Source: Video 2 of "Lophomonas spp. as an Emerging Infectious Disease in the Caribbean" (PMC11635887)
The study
The authors describe two elderly patients in the Caribbean with respiratory illness whose airway samples were examined by microscopy for flagellated protozoa. Such protozoa and detached ciliated airway epithelial cells can be confused, and the literature disputes how to tell them apart. Features used include body shape, flagella or cilia, nucleus position and type of movement.

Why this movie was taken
It documents material from Case 1, a 71-year-old ventilated man; the text names a bronchiolar lavage specimen. It is the less magnified, clearer companion to a more zoomed-in video. It is a single-panel light-microscopy view with a pink background; no stain or fluorescent marker is described. Frame interval, magnification and scale are not given, and many frames are duplicates.

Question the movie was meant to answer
Which bodies in the specimen, if any, move by themselves, how do they move, and what shape and surface features do they have?

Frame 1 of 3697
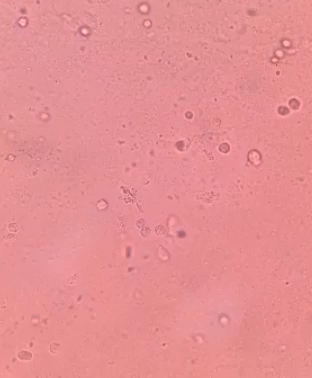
Lavage fluid carries whatever washes loose from the lower airways: shed epithelial cells, white and red blood cells, mucus, microbes and debris. In the intact airway, ciliated cells anchor in the epithelium and beat hundreds of apical cilia together to move mucus toward the throat. In other work, cilia on detached cells or apical fragments can keep beating while ATP lasts, so a tuft at one pole rocks or spins the body. A flagellated protozoan instead swims with a few long flagella, often on a pear-shaped or oval body, sometimes with jerky turns. The movie tests which bodies here power their own movement, and by which pattern.

In this frame the fluid holds a sparse, mixed population. Most bodies are smooth and round, single or paired, probably blood cells, rounded host cells or yeast; some look pale and others dark partly because they lie at different depths. Several granular cells near the central debris are probably leukocytes, and ragged clumps suggest mucus or broken cells. A larger rounded cell has an uneven interior, and a teardrop-shaped body lies below the granular cells. Neither shape settles identity: no cilia, flagella or clear nucleus is resolved, and a single frame cannot show motility.

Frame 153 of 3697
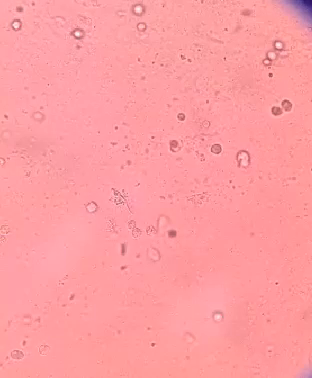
One body powers its own movement: the larger rounded cell right of centre rocks back and forth like a pendulum. Its long axis swings through roughly 25 degrees about every 12 frames, from nearly upright to tilted and back, about ten times before the recording breaks. The pale lobes inside turn with the rim, so the whole cell rocks rather than changing shape. Neither the paired cells nor the teardrop body does this. Such a regular reversal fits cilia on a detached cell or fragment, or a flagellate held in place; no appendage is resolved.

Travel is a separate matter. The rocking cell moves about half a small-cell width from its round neighbour, but the pale round cell beside the debris clump and the teardrop body shift almost as far, so drifting fluid probably carries them all. The dark body slides to the lower left and uncovers a separate pale ring, as the dark rod and a blurred cell drift the same way. After a blank the arrangement jumps back, which marks a restart and not a return swim.

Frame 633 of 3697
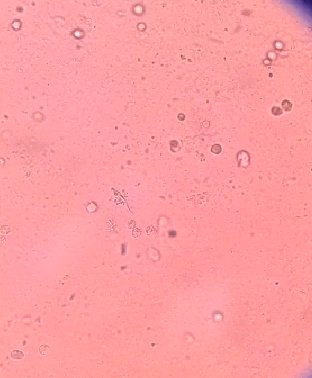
No body moves or changes shape over this interval. The larger notched cell keeps its orientation and its gap from the round neighbour, and the dark body stays against its pale partner. Even the finest debris holds its place, although free particles this small normally jitter by Brownian motion in fluid. The stillness is therefore probably a held or repeated frame, and does not show that cilia or flagella have stopped or that ATP has run out.

The still view does sharpen the anatomy. The notched cell has a dark rim around a pale interior, indented from its lower edge, with no ciliary tuft or flagellum resolved. It is caught near the upright end of its earlier swing. The dark body overlaps the pale outline so closely that the pair could pass for one cell with dense, off-centre contents, perhaps a nucleus. It uncovered a separate ring before the recording broke, however, so these are probably two bodies at different depths.

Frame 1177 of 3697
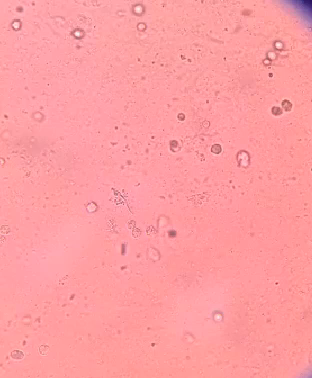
The specimen again shows no biological change. The notched cell keeps its outline and its distance from the round neighbour, the dark body stays against its pale partner, and the teardrop body and granular cells hold their places. Slight softening and recovery of fine texture affects the whole field at once, so it is not granule movement or cell activity.

The fine debris is still fixed too, which strengthens the reading that this is held playback rather than a pause in beating or death of the cells. The evidence for self-powered movement therefore still rests on the early rhythmic rocking of the notched cell. Because frame number does not track real time here, that rhythm cannot be turned into a beat rate, and it cannot by itself separate ciliary rocking from the movement of a tethered flagellate.

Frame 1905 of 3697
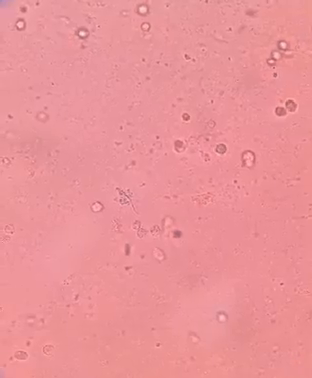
The cells are carried together rather than moving themselves. The scene is unchanged until just before the end of the interval, then the field has slid by about half a small-cell width and dimmed by the current frame, probably because the held view has been released. The notched cell, round neighbour, dark-and-pale body and teardrop body all shift by about the same amount and keep their spacing, as stage or image movement would produce. The notched cell is still near the upright end of its swing, with its lower indentation. A single new view cannot show whether rocking has resumed.

The dark-and-pale body reads as one rounded outline with a grey interior and a pale crescent at one side. Its ring was separate before the pause, so the dark body has more likely come to lie over a pale cell at another depth. The larger debris keeps its arrangement through this displacement, so it has probably settled or is held in mucus, or little real time has passed.

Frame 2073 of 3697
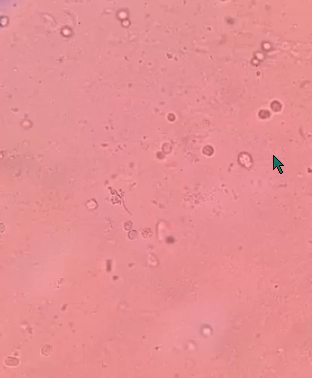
The notched cell rocks again, and this is the clearest sign of self-power in the specimen. Its oval swings from nearly upright to tilted by roughly 25 degrees and back, about every 12 frames. The lobes inside turn with the rim, as in a whole cell being turned, not one deforming. The paired cells, teardrop body and round neighbour show no such rhythm. Beating cilia or a flagellum could drive it, but none is resolved.

The cell also drifts away from its round neighbour until the gap has grown by about 0.8 of a small-cell width, leaving small debris beside its lower edge behind. This is not a swim: the pale round cell beside the debris clump moves nearly as far and the teardrop body about two-thirds as far in a similar direction. The dark body slips off the pale cell to its lower left, leaving a clear ring behind, while a dark rod and a blurred round cell lower in the field drift the same way. Fluid layers at different depths probably slide past one another.

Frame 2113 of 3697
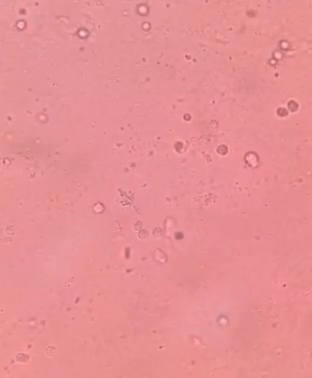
The larger notched cell again lies closer to its round neighbour and has its irregular, elongated outline, but this does not show that it swam back. The recording breaks between the two views, and bodies at several depths are rearranged together, so footage of an earlier moment has probably restarted. After the break the notched cell keeps almost the same gap from its neighbour but goes on tilting, with dark material still at its lower margin. This continues its rocking, as cilia or a flagellum would cause, although no beating appendage is resolved.

The dark body once more covers the pale cell, leaving only a crescent. This supports two bodies overlapping at different depths. Across the break it shifts up and to the right, as the dark rod and the blurred round cell do, though somewhat less far than either. It is probably carried passively. The notched cell is the only body here with a movement the others do not share: its rocking, since even its travel is largely common drift.

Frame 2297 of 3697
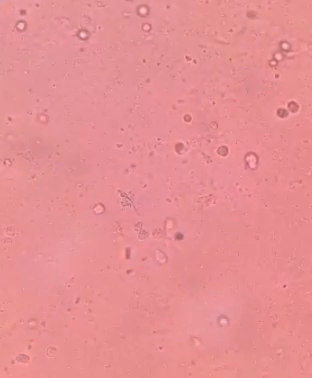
The notched cell rocks steadily through another full pass, swinging roughly 25 degrees about every 12 frames while its inner lobes turn with it. Neighbouring cells do not rock. The swings repeat with even rhythm, which suits beating cilia or a flagellum and argues against a crawling leukocyte.

The cell also makes the same one-way drift from its round neighbour, leaving fine debris behind. Its gap then returns abruptly to the starting value as the dark body, rod and blurred round cell reset, so the recording has almost certainly replayed. This is one event seen again.

The repeat clarifies the travel. The dark body slips off its pale partner toward the lower left, as do the rod and blurred cell. The notched cell goes rightward instead, but so does the pale round cell beside the debris clump, almost as far, and the teardrop body more slowly. Flow that differs with depth probably explains both directions. No cilia or flagella are resolved, so rocking in place cannot separate a ciliated cell from a protozoan.

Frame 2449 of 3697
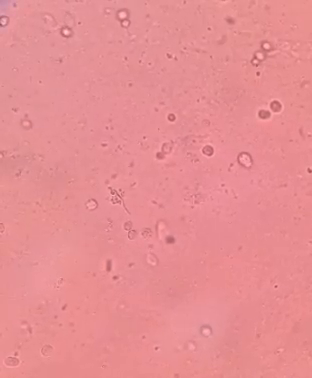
The suspension is probably being sheared, with cells at different depths drifting at different rates, while the notched cell adds a rocking of its own. This appears to be the same sequence replayed. The notched cell moves gradually about 0.7 of a small-cell width away from its round neighbour, leaving fine debris beside it behind. The pale round cell beside the debris clump and the teardrop body shift almost as far in the same general direction, and the granular cells about half as far. The dark body meanwhile slides off its pale partner, and the rod and blurred round cell drift the same way, as a second layer would.

The notched cell swings between upright and tilted about a dozen times, and the narrower lower pole sweeps farthest. Its pale lobes and the darker spot between them keep their arrangement as they turn; they might be nucleus or vacuoles. Shear would tumble a cell one way, and amoeboid change would not repeat so evenly. Cilia or a flagellum could, but neither is resolved.

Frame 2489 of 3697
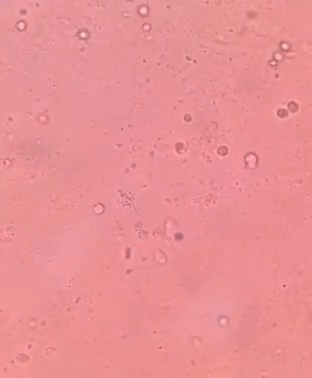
The notched cell rocks while its surroundings stay almost still, which shows self-powered movement far better than its earlier travel. Its return close to the round neighbour follows a break in the recording that also puts the dark body back over its pale partner, so this is another replay and not a swim back.

After the break, the gap to the neighbour stays nearly constant, and the teardrop body, paired cells and dark body keep their spacing. Yet the notched cell goes from a broad, two-lobed outline to a tilted oval, then to a more upright oval with dark material at its lower-left margin. These are one or two cycles of the swing seen before, at the same rhythm.

Beating cilia could rock a detached cell this way, as could a tethered flagellate. Amoeboid deformation is unlikely, since the swing reverses so regularly. The dark margin might be a ciliary tuft, but it could equally be attached debris, since no individual appendage is resolved.

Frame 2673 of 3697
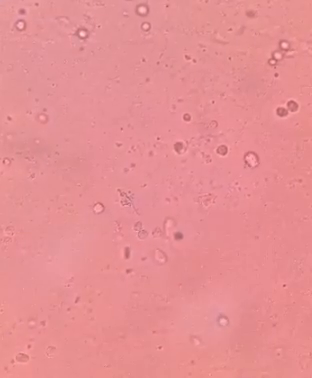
The notched cell makes its one-way departure again, and this pass answers a question I left open: the dark material at its lower-left margin is probably loose debris, not a ciliary tuft. As the cell drifts roughly two-thirds of a small-cell width from its round neighbour, the speck keeps its distance from that neighbour and separates from the cell. Cilia anchored in the cell would have travelled with it. The teardrop body drifts in a similar direction, so flow probably supplies the travel.

The cell rocks throughout, swinging about 25 degrees between upright and tilted every 12 frames or so. Darker spots within its pale interior turn with the rim; they could be granules, nuclear lobes or vacuoles. A crawling leukocyte would not keep such a beat, which leaves a ciliated cell or fragment, or a protozoan.

The dark body slips completely off its pale partner, exposing a separate ring, then covers it again as the replay restarts. No beating cilia or flagella are resolved.

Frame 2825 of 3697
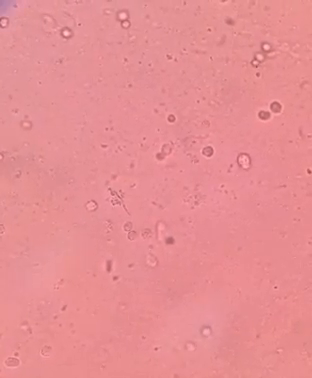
Shared drift of cells in the fluid can account for nearly all of the notched cell's travel, so its rhythmic rocking in place is what marks it as self-powered. Over this slow, one-way pass, probably the same event again, the notched cell moves about 0.6 of a small-cell width from its round neighbour. The pale round cell beside the debris clump shifts as far in nearly the same direction, and the teardrop body almost as far. The dark body and rod drift oppositely and downward, as another fluid layer would carry them.

Meanwhile the notched cell alternates between tilted and upright ovals about every 12 frames, through some 25 degrees, whereas the two paired cells show only a few degrees of irregular change. Weak shear explains such regular reversal poorly, and so does leukocyte deformation. Ciliary rocking of a detached cell or a flagellate's wobble fits. No appendage is resolved, and the speck beside it is again left behind, supporting loose debris.

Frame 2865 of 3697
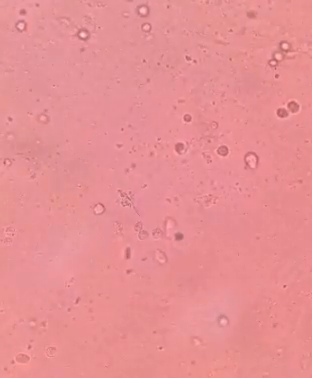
The notched cell again rocks in place while its neighbours hardly move, the clearest self-powered movement here. It begins beside its round neighbour again only because the recording has restarted, as the dark body is back over its pale partner too. From there the gap stays nearly constant and the paired cells keep their spacing and tilt. Yet the cell's notched, irregular outline becomes a broad tilted oval, then a narrower upright one with the dark speck at its lower left. The granular cells soften over the same frames, so focus may blur the notch, but it would not retilt one cell alone in step with every earlier pass.

This is the same event as before, so it adds no independent evidence. If playback is near ordinary video speed, each swing takes under a second, faster than leukocytes usually crawl. That favours turning by cilia or a flagellum over amoeboid deformation, but the true timing is unknown. No appendage is resolved, so ciliated cell and protozoan remain unseparated.

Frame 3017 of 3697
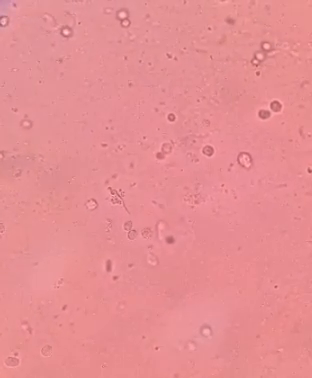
The notched cell drifts away from its round neighbour at a steady pace, with no dart or jerky turn, while cells at other depths slide past one another. It gains about 0.7 of a small-cell width. The pale round cell beside the debris clump and the teardrop body move nearly as far in a similar direction, so drifting fluid still explains most of this travel. The dark body slips off its pale partner the opposite way, as do the rod and blurred round cell. A computer cursor crossing the view confirms screen playback, so this is probably the same event again.

The cell rocks all the while, tilting some 25 degrees and back about a dozen times as its pale, spotted interior turns with it. The specks at its lower left stay fixed relative to the neighbour and are not stirred. Vigorous cilia on that side would probably sweep loose debris, although mucus could hold it. Any beating appendages therefore probably lie elsewhere on the cell, or are weak. Tumbling or leukocyte deformation would not give so regular a swing. No appendage is resolved.

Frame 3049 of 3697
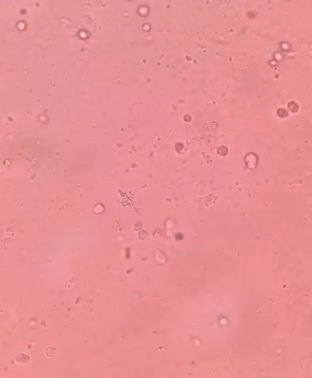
The fluid layers slide past one another enough to mimic swimming, and an otherwise passive pair now shows how much. The cells jump back to their starting arrangement as playback restarts: the notched cell is again near its round neighbour and the dark body over its pale partner. Comparing the end of the last pass with this start, two smooth bright cells at the top edge had halved their separation, a shift of about 0.7 of a small-cell width, matching the notched cell's departure. They are probably unattached and drifting at different depths, so travel alone cannot mark a motile cell here.

After the restart, the notched cell keeps its gap while its outline goes from notched to a broad tilted oval, then more upright with the lower-left indentation visible again. The paired cells hold their tilt. This back-and-forth without a full spin continues the regular rocking, as cilia on a detached cell or a restrained flagellate could drive it. Focus and the adjacent specks alter only the apparent notch. No appendage is resolved, and the replay adds no independent evidence.

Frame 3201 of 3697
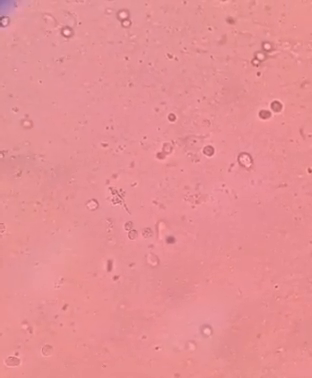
The notched cell makes its one-way departure again, probably the same replayed event, and shows two motions that need different causes. Its travel, about 0.7 of a small-cell width from the round neighbour, is matched by the pale round cell near the debris clump and nearly by the teardrop body, so drifting fluid can account for it. The dark body slides the other way off its pale partner, and the two bright cells at the top edge close to near contact.

Meanwhile the notched cell swings between upright and tilted about a dozen times, evenly spaced, while the paired cells turn only a few degrees. Steady shear would not reverse a tumble this way, and a deforming leukocyte would not keep the beat. Ciliary or flagellar rocking is the likeliest cause.

As the lower-left specks are left behind, the rim closes around a pale, spotted interior. The "notch" was therefore probably a passing view or partly overlapping debris, not a fixed feature. No ciliary tuft or flagellum is resolved on that rim.

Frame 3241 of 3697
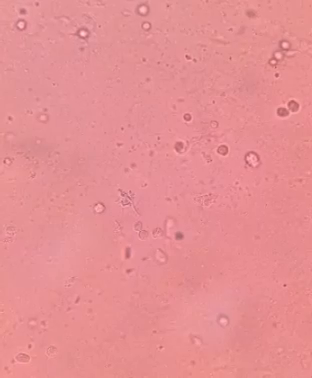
The notched cell stays beside its round neighbour and tilts back and forth in place, with no swimming or jerky stroke. Playback restarts within the interval: its gap closes abruptly, the dark body returns over its pale partner and the two bright cells at the top edge separate. From there the gap holds nearly steady while its lobed, indented outline fills out into an upright oval, then tilts by nearly 30 degrees.

The passive cells show which part of this is biology. The upper of the two paired cells briefly looks angular and then smoother, and the round neighbour's interior changes contrast, probably from focus or image sharpening as playback resumes. The filling of the notch may have the same cause. The tilt does not: the pair barely turns, and the tilt matches the cell's swing in the earlier passes. Ciliary or flagellar rocking therefore remains the best reading. No appendage is resolved.

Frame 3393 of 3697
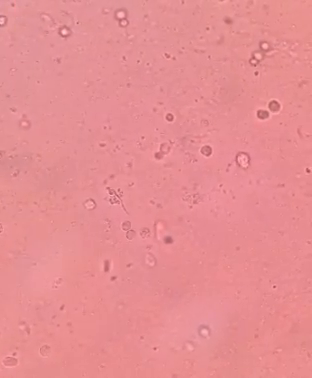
Fluid drift carries the notched cell away from its round neighbour at an even pace, probably the same event replayed. The gap widens by similar small steps throughout, about 0.6 of a small-cell width in all, with no dart or pause. The pale round cell beside the debris clump and the teardrop body shift about as far, whereas the dark body leaves its pale partner toward the lower left, alongside the rod and blurred round cell. So steady a pace favours passive transport over swimming or stop-and-go crawling.

On top of this drift the cell rocks about a dozen times, roughly 25 degrees each way between tilted and nearly upright. Its brief lower-left point disappears as the adjacent specks are left behind, so debris overlap explains the point but not the rocking. Cilia or a flagellum could drive it.

The cell is only about 1.4 times as wide as its neighbour. If that neighbour is a red cell, this size would suit a small rounded ciliated fragment or a small protozoan. A leukocyte matches in size but would not rock to a beat. No appendage is resolved.

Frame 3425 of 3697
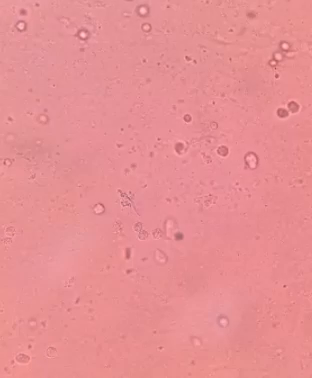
The notched cell rocks beside its round neighbour without travelling. It is close again only because playback restarted: the gap, the dark body over its pale partner and the two bright cells at the top edge all reset together. Afterwards the gap stays within a few percent, while the cell goes from a notched, tilted outline to a narrower upright one, then a broad lobed one, then upright again. The paired cells barely turn. This matches the regular swing of the earlier passes, which cilia or a flagellum could drive.

Shadows swing from one side of the field to the other at the same time, probably because the camera shifted over the eyepiece, which could alter how a thick, lobed cell looks. It cannot explain the rocking, which went on in earlier stretches without such a swing. Camera shifts could also displace out-of-focus cells relative to sharp ones, but cell spacing hardly changed during this one, so sliding fluid layers remain the likelier cause of the depth-dependent drift. No appendage is resolved, and the replay adds no independent evidence.

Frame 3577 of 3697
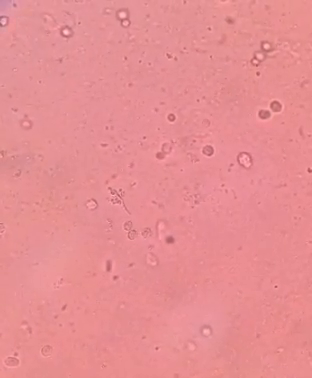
Passive drift again appears to carry the notched cell away from its round neighbour, probably in the same event replayed. The gap grows evenly, by about 0.7 of a small-cell width in all, without a dart or pause. A granular cell near the lower edge, probably a leukocyte, gives a useful new comparison: relative to that same neighbour it shifts about as far in nearly the same direction, pulling away from the oval cell beside it. The pale round cell near the debris clump does much the same. A shift shared by such distant cells needs no cilia or flagella, and fits fluid layers sliding or, less likely, a depth-dependent optical shift.

The dark body slips off its pale partner toward the lower left, as the rod and blurred cell also move. The notched cell alone keeps rocking, about a dozen even swings between upright and tilted, ending as a smooth-rimmed oval with a lobed interior, its specks left behind. That rhythm needs a motor in or on the cell, probably cilia or a flagellum, but no appendage is resolved.

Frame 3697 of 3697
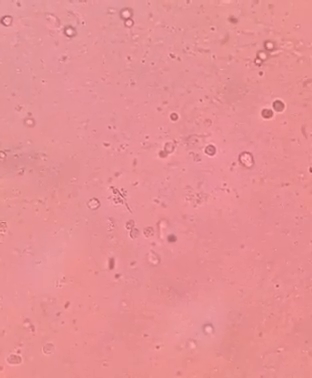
The notched cell rocks to the end of the movie, still the only body doing so: it swings some 25 degrees between upright and tilted about every 12 frames while the paired cells barely turn. After what is probably one last replay restart, it also leaves its round neighbour by about 0.7 of a small-cell width.

Partway through, the notched cell, the pale round cell near the debris clump, the teardrop body, the closing bright pair at the top edge and the dark body all take a sudden large step together. This is no pulse of flow: the view jumps straight to an arrangement that earlier passes reached only some sixty frames later, so the playback skipped ahead. The drift itself is an even one shared by distant cells.

At the movie's end no body clearly swims. The steady rocking marks the notched cell as self-powered, probably by cilia or a flagellum. With no appendage or nucleus resolved, a detached ciliated cell and a protozoan cannot be separated here, but a leukocyte is unlikely.

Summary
Lavage fluid holds cells and debris washed from the airway. In other work, detached ciliated cells rock or spin while ATP lasts, and flagellates swim. Here the suspension contains smooth round cells, granular cells that are probably leukocytes, ragged debris and one larger cell with a pale, lobed interior.

No elapsed time can be given because playback is held, replayed and once skipped. The scene is static from about frame 155 to 1898. The rest is one short recording shown repeatedly, with restarts near frames 148, 2094, 2276, 2465, 2654, 2843, 3025, 3214, 3403 and 3592. In every pass the larger cell rocks about 25 degrees back and forth, once every 12 frames or so, about fifteen times. Its inner lobes turn with its rim. Neighbouring cells do not rock. The cell also moves about 0.7–0.85 of a small-cell width from its round neighbour, but distant cells share this drift, so layered flow probably carries it. The shared jump before frame 3697 is skipped footage. A dark body slides off a separate pale cell in the same drift.

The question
One body moves by itself: the larger cell. Its movement is regular rocking in place, seen between frames 1 and 134 and in every later pass (for example frames 1905–2073 and 2297–2449). The narrower lower pole sweeps farthest. It does not swim, dart or spin fully, and its travel is shared by passive cells. It is oval, dark-rimmed and about 1.4 times as wide as its neighbour. The teardrop body looks suggestive but only drifts. The rhythm points to cilia or a flagellum and away from a leukocyte. No cilia, flagellum or definite nucleus is resolved, so a detached ciliated cell or fragment and a protozoan remain unseparated. Faster strokes of the appendages themselves could have been missed.

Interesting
1. The larger cell keeps a steady rhythm while specks beside it stay unstirred. The beating side may therefore face away from them, or the rocking may be slower than the strokes that drive it; nasal cilia in healthy children beat at about 10 Hz (PMC7545929). I am confident of the rocking, not of its motor. High-speed phase contrast with a known frame rate, then tubulin labelling of the same cell, would test this.

2. Size may help identification. *Lophomonas blattarum*, a flagellate reported from airways, is described as 20–60 µm with a double flagellar tuft (PMC4077114), and detached ciliary tufts can be mistaken for it. If the round neighbour is a red cell, the rocking cell would be only about 10 µm. That would favour a ciliated fragment, or a smaller flagellate, but no scale is given. A stage micrometer, nuclear staining and PCR would test it.

3. Cells at different depths change spacing. The two bright cells at the top edge go from well separated (frame 1) to almost touching (frames 2073, 3201), whereas three bright round bodies of decreasing size stay lined up. The pair is probably drifting in separate layers; the trio is probably attached, perhaps budding yeast, although red cells or droplets fit too. Confidence is moderate for the flow, low for yeast. Inert beads with a fixed camera, and Calcofluor staining with culture, would test them.

